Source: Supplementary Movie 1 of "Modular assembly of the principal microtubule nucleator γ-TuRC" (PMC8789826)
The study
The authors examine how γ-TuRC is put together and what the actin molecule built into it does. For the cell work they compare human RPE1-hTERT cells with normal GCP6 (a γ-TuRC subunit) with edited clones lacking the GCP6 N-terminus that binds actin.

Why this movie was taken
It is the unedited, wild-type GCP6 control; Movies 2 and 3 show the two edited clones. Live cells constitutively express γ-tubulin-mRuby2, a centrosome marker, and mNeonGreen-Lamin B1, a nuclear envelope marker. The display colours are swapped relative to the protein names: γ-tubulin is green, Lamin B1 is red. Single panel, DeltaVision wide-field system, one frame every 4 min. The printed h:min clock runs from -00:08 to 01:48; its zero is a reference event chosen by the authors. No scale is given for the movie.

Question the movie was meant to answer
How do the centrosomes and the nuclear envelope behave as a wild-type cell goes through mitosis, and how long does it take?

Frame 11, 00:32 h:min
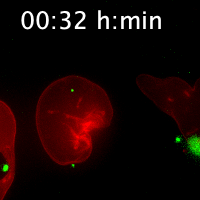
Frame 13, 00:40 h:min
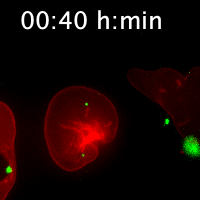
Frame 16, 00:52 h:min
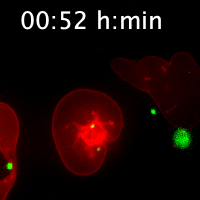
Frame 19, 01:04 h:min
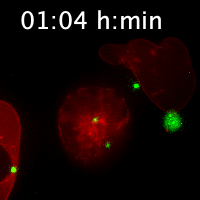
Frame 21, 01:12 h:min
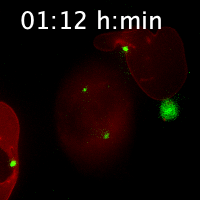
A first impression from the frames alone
Centrosomes nearly span the closed nucleus, then draw close over folded envelope before breakdown, while keeping roughly the same projected direction. Seen: the γ-tubulin foci reach about 85% of nuclear length at 00:28, fall to about 25% by 00:44-00:52, and widen again after the rim opens. The line joining them stays near vertical throughout: almost vertical at 00:32, about 14 degrees off at 00:52, about 30 degrees at 01:08 and about 20 degrees at 01:28 (my estimates from the sheets). The largest single step inward is at 00:40-00:44, when Lamin B1 folds gather around the inward-moving centrosome. Known: dynein on the prophase envelope can bring RPE1 centrosomes to the shortest nuclear axis. Inference: the axis may tip in depth and return, or the poles may truly approach and be pushed apart again along a remembered axis. Either way, early end-to-end separation does not simply fix the poles, yet its direction roughly predicts the division axis.

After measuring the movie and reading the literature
Centrosomes part, then draw close before nucleus opens
In all three filmed cells the two centrosomes move far apart around the closed nucleus and then look close together again before it opens, a course already described in this cell line; whether they end above and below the nucleus cannot be tested here, and the early direction matches the later division axis in only two of the three cells.

As a human cell prepares to divide, its two centrosomes slide around the closed nucleus to become spindle poles. The first reader noticed that in the wild-type cell they nearly span the nucleus, draw close, and spread again.

That is seen. Projected distance climbs to 81 px (0.83 of nuclear length) at 00:28, falls to 21 px (0.23) at 00:48, and is 50-55 px in the spindle. It is not drift or turning in the plane: in the largest step one centrosome moves about 24 px, the nearest lamin fold about 2 px. Two details change. Separation begins to grow again before the rim opens, and the fold does not gather in that step: its bright area is constant.

Both other cells, from edited clones, do the same: 79 to 1 px and 102 to 9 px. That is three of three cells, only one of them wild type. Movie 3 hesitates on the way, returning from 68 to 89 px before closing.

What it means is untested, because there is no depth, microtubule marker or inhibitor. My preferred reading is that the centrosomes slide toward opposite faces, one above and one below. In three of three cells a centrosome reaches the rim and turns inward, and in movie 2 they overlap fully and part within minutes. Against it, reaching the rim is not crossing it; the main cell's lower centrosome is back at the rim at 01:00; and two of three cells widen before the rim visibly opens. Approach on one face remains possible, and the shrinking outlines in the clones leave room for some tipping.

The remembered axis does badly. Early and division directions agree within about 20 degrees in two of three cells and differ by about 53 degrees in movie 2. Chance alone gives such agreement about 13% of the time, and a shared long-axis cue would too.

The source paper does not report the movement: Fig. 5d skips it, Fig. 5e gives durations, and Supplementary Fig. 13 has fixed-cell and biochemical data. The nearest paper, PMC7290758, does describe it in RPE1, with side views: in 10 of 13 cells distance rises, then falls as centrosomes settle above and below the nucleus. PMC10791920 gives the endpoint and a LINC/dynein mechanism.

A side note: the movie descriptions label metaphase frames as envelope breakdown; the rim opens roughly 25-30 min earlier in all three movies, though movie 3's time is by eye.

Verdict: real, repeated, already known.

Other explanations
1. True approach on one face: about 15-20%. For: centrosome congression exists in U2OS when Eg5 is inhibited (PMC7262599); main lower focus turns back at the rim as easily as it crosses. Against: complete overlap in movie 2 followed by bipolar separation within 4 min. Needs z; not excluded.
2. Nucleus tipping out of plane with fixed centrosomes: about 5%. Against in main: outline and landmark stay while a focus moves about 24 px. Not excluded as a contribution in the clones: outline shrinks (movie 3 6769 to 4548 px area; movie 2 Feret 111 to 94 px), which rounding also gives.
3. Drift, focus or frame artefact: under 2%. Three files show the same course.
4. Remembered axis (asked by the first reader): about 5%. Test run: early against division axis agrees within about 20 deg in 2 of 3 cells (main 16-20, movie 3 about 0), fails in movie 2 (about 53 deg undirected, about 130 if poles are followed by brightness). Two or more of three by chance: about 0.13. In main and movie 3 the wide axis also lies near the nuclear long axis, so a shared long-axis cue would do.
5. Effect of the GCP6 edit: not needed, since the 1 wild-type cell shows the course; a difference in degree is untestable with 1 cell per line.

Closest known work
PMC7290758 (opened), nearest: RPE1, centrin1-GFP with XZ views. In 10 of 13 cells centrosomes reach opposite nuclear edges, one reverses, the other goes over the edge, so their distance "transiently increases and then decreases as the centrosomes settle near the nuclear center on the ventral and dorsal surfaces"; 3 of 13 stay at the edges. It cites Magidson 2011 (not opened) for about 75% dorsal/ventral. Same course in projection; here depth is lacking. Left as new: a lamin marker, and an early-axis comparison that fails in 1 of 3 cells.
PMC10791920 (opened): RPE-1 centrosomes reach the shortest nuclear axis at permeabilization, through LINC-dependent dynein loading. Same endpoint, with mechanism; differs in using patterned cells and 3D.
PMC7262599 (opened): U2OS; separation reversible, congression beneath the nucleus under Eg5 inhibition. Reversal is induced, on one face.
PMC8014196 (opened): review of biased movement to the shortest nuclear axis.

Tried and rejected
Mask in a check merged a neighbour in frames 1-12; ratios discarded, redone in a check. Movie 2 mask failed there, redone in a check (frame 1 merged, ignored). Fold gathering in the main cell's largest step: rejected. In movie 2, by contrast, bright fold area rises from 151 to 1549 px around the foci, so gathering is real in 1 cell; movie 3 is saturated and unreadable. Rim-continuity score: fits the visible opening in main and movie 2, but in movie 3 falls from 01:28 because of saturated glow while the rim is still visible at 01:52, so that opening time is by eye and uncertain. Spot area as a depth cue: dropped, green is display-thresholded. Lamin signal outside the nucleus as a leak measure: display floor, uninformative. Searches for the Magidson and Nunes originals returned neither.

